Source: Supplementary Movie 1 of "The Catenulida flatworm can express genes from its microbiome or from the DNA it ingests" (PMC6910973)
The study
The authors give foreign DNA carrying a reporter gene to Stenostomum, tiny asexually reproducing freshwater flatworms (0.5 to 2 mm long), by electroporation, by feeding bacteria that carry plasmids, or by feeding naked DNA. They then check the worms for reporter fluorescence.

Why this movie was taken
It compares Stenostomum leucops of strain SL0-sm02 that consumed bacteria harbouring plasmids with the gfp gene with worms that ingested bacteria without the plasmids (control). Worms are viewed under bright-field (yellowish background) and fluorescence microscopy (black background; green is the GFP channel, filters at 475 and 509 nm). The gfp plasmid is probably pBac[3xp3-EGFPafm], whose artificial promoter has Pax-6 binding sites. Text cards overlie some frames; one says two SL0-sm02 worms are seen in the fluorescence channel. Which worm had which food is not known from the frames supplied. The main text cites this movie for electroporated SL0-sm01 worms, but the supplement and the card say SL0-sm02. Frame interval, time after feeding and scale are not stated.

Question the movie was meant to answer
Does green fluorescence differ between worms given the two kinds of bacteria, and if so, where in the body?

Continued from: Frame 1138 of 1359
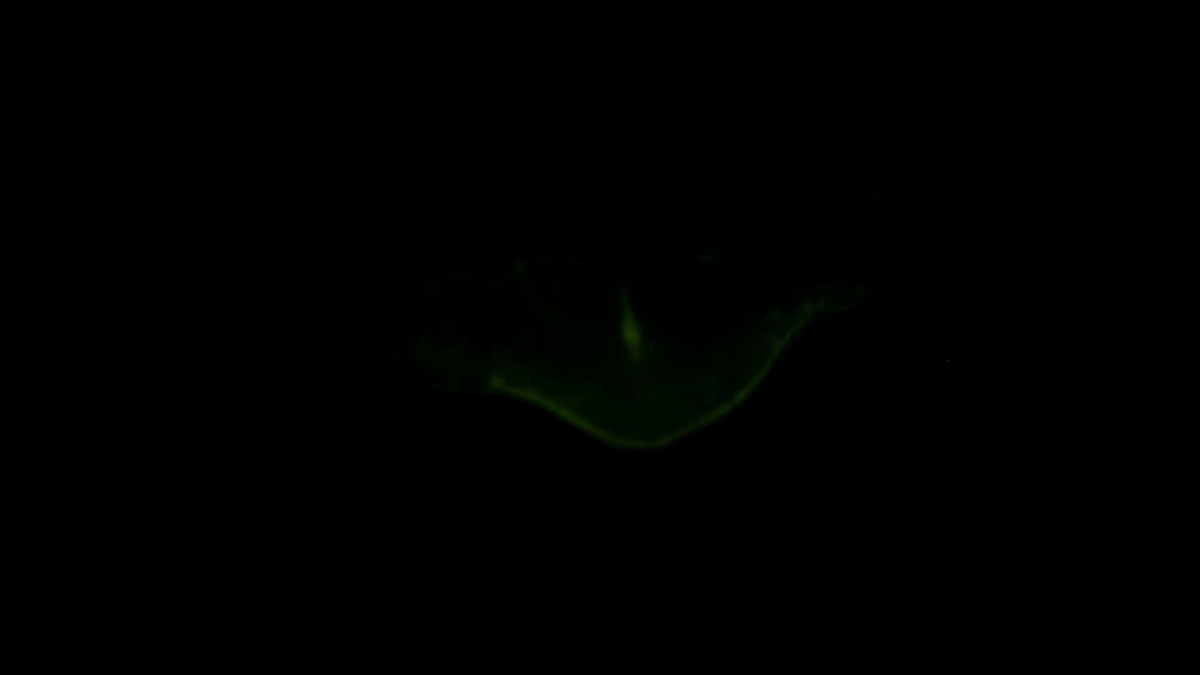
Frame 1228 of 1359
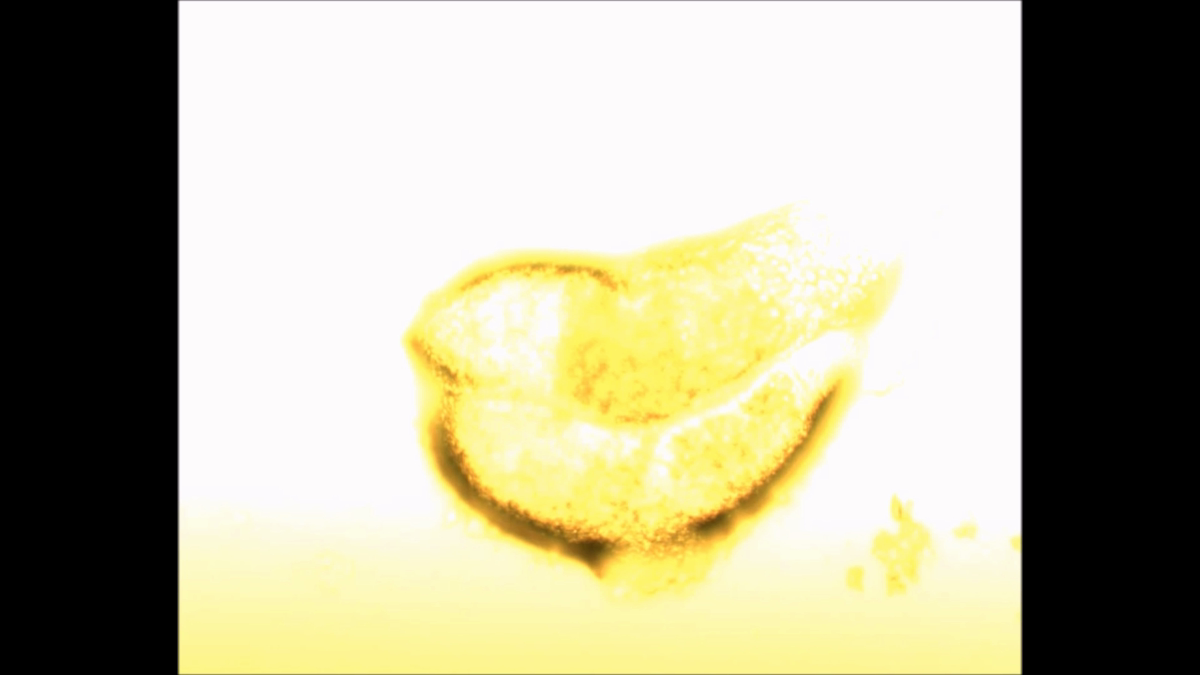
The transmitted light returns and shows two bodies pressed together, probably the plasmid-fed worm above and the control curled along its convex flank. The upper body lies almost where the emitting worm was, with much the same convex lower edge. The lower arc covers the zone into which a faint glow had spilled from that edge, and which otherwise gave no GFP-channel signal. The control therefore probably already lay there, lit only by its neighbour, which is good evidence for a difference between worms. The dark interval leaves some room for movement, and saturation leaves the outlines, even a single folded worm, uncertain.

The upper worm has relaxed its deep fold to a shallow dip in its concave wall, a little behind where a pale front region meets granular gut. What I called a mid-trunk cleft may therefore have lain nearer the gut front. Clear droplets in its hind trunk fit the dark pockets seen there in fluorescence, so those droplets probably are not the emitters. Diet and gut load remain alternatives to GFP expression.

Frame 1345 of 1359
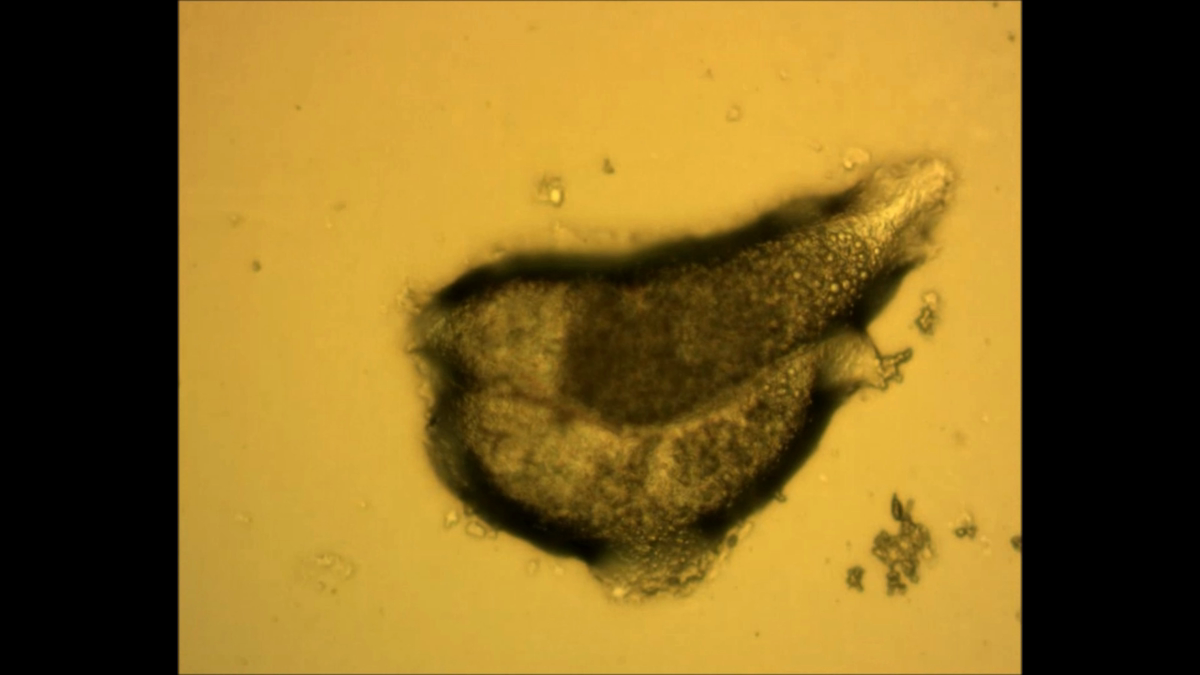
Both worms now lie almost motionless, pressed flank to flank, a marked change from their earlier bending and stretching. The thick dark border enclosing them as one unit suggests the edge of a thin water film, whose surface tension could flatten and pin them; contracted muscle or declining health could also explain the stillness. Late on, this border thins and frays at the front of the upper worm and breaks near its tail, perhaps as the film retreats, though damage to the epidermis is possible. A granular bulge on the lower worm's outer flank persists, its cause unclear.

Once the glare clears, two separate guts rule against my single-folded-worm alternative. The upper worm's dense gut, sharp gut front and droplet-filled hind trunk match the plasmid-fed worm; the sparse, mottled gut below matches the control. The two pale gut-free fronts lie side by side. The control's place along the emitter's convex flank, where faint light had spilled earlier, supports a between-worm difference in fluorescence. The dark interval keeps its exact earlier position inferred, and bright-field cannot separate GFP from diet-related autofluorescence.

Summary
Stenostomum swallows bacteria into a simple blind gut. If plasmid DNA escapes digestion and reaches worm nuclei, it could be transcribed into GFP; the movie does not show these steps.

In the first GFP-channel sequence (frames 187–406), one worm emits from head and trunk while bending, reshaping its head and once contracting into a short spindle (near 250). As the light changes (403), a second worm's dark flank shows inside its arc. Bright-field (448–703) shows two active worms: the plasmid-fed one has a densely packed gut, the control a sparser one. Longitudinal muscle probably shortens each body and circular muscle lengthens it, with internal fluid coupling head, trunk and tail.

When fluorescence returns (811–1138), again only one worm emits. It folds into a V by 880, tightens the cleft by 952, shifts the fold backward by 955 and becomes S-shaped by 1105. Bright lines follow these folds, and overall brightness changes probably reflect illumination or exposure, so new GFP synthesis is not seen. By 1228–1345 the worms lie pressed together and nearly still, perhaps held by a thinning water film.

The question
Partly. Only one worm emits clearly in the GFP channel (187–406, 811–1138), whereas bright-field shows two (448–703, 1345); the cards and gut contents identify the emitter as plasmid-fed. Its signal spans head, trunk and tail, strongest at margins and folds (952). In the well-exposed frames the gut-free head emits at roughly 80–90% of the front trunk (916, 1105) and the tail at about half or a little more. Gut contents are therefore not the only source, and no brain-shaped focus appears.

The control lay beside the emitter in the first sequence, since its flank is seen while the emitter still shines (403), and gave no more than a faint glow. That glow, a few percent of the emitter's signal, hugs the emitter's flank and fades with distance, so it is probably scattered light. A similar one-sided glow (967–1135) lies where the control is found later (1228–1345), so it was probably dark then too. With one worm per diet, unequal gut loads and a card saying the control had "not consumed the bacteria", the movie supports a difference but cannot prove GFP expression.

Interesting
1. The signal is broad, not neural (187, 916, 952), although the probable promoter has Pax-6 sites. In a related Stenostomum, pax4/6 genes are expressed in brain, nerve cords, pharynx and sensory pits, and a pax6-promoter GFP construct was reported in the sensory pits of S. leucops [PMC10664644]. The promoter may be leaky here, GFP may spread from other cells, or this may be diet-related autofluorescence. I am confident of the pattern, not its cause. Emission spectra, gfp in situ hybridisation, RT-PCR and worms fed promoterless plasmid would help.

2. The plasmid-fed worm's gut is denser and darker (448, 1345), perhaps from diet, recent feeding or nutritional state. The difference is clear, its cause unknown. Matching meals with and without plasmid, then staining lipid and measuring fluorescence in many worms, would separate gut load from reporter expression.

3. The concave body wall opens one fold while deepening another (952–955), and the opposite flank puckers later (by 1105). This suggests locally controlled longitudinal muscle; I am fairly sure of the shifting folds, less of the control. Phalloidin staining and calcium imaging could test it, with unconfined worms checking whether the mount causes folding.

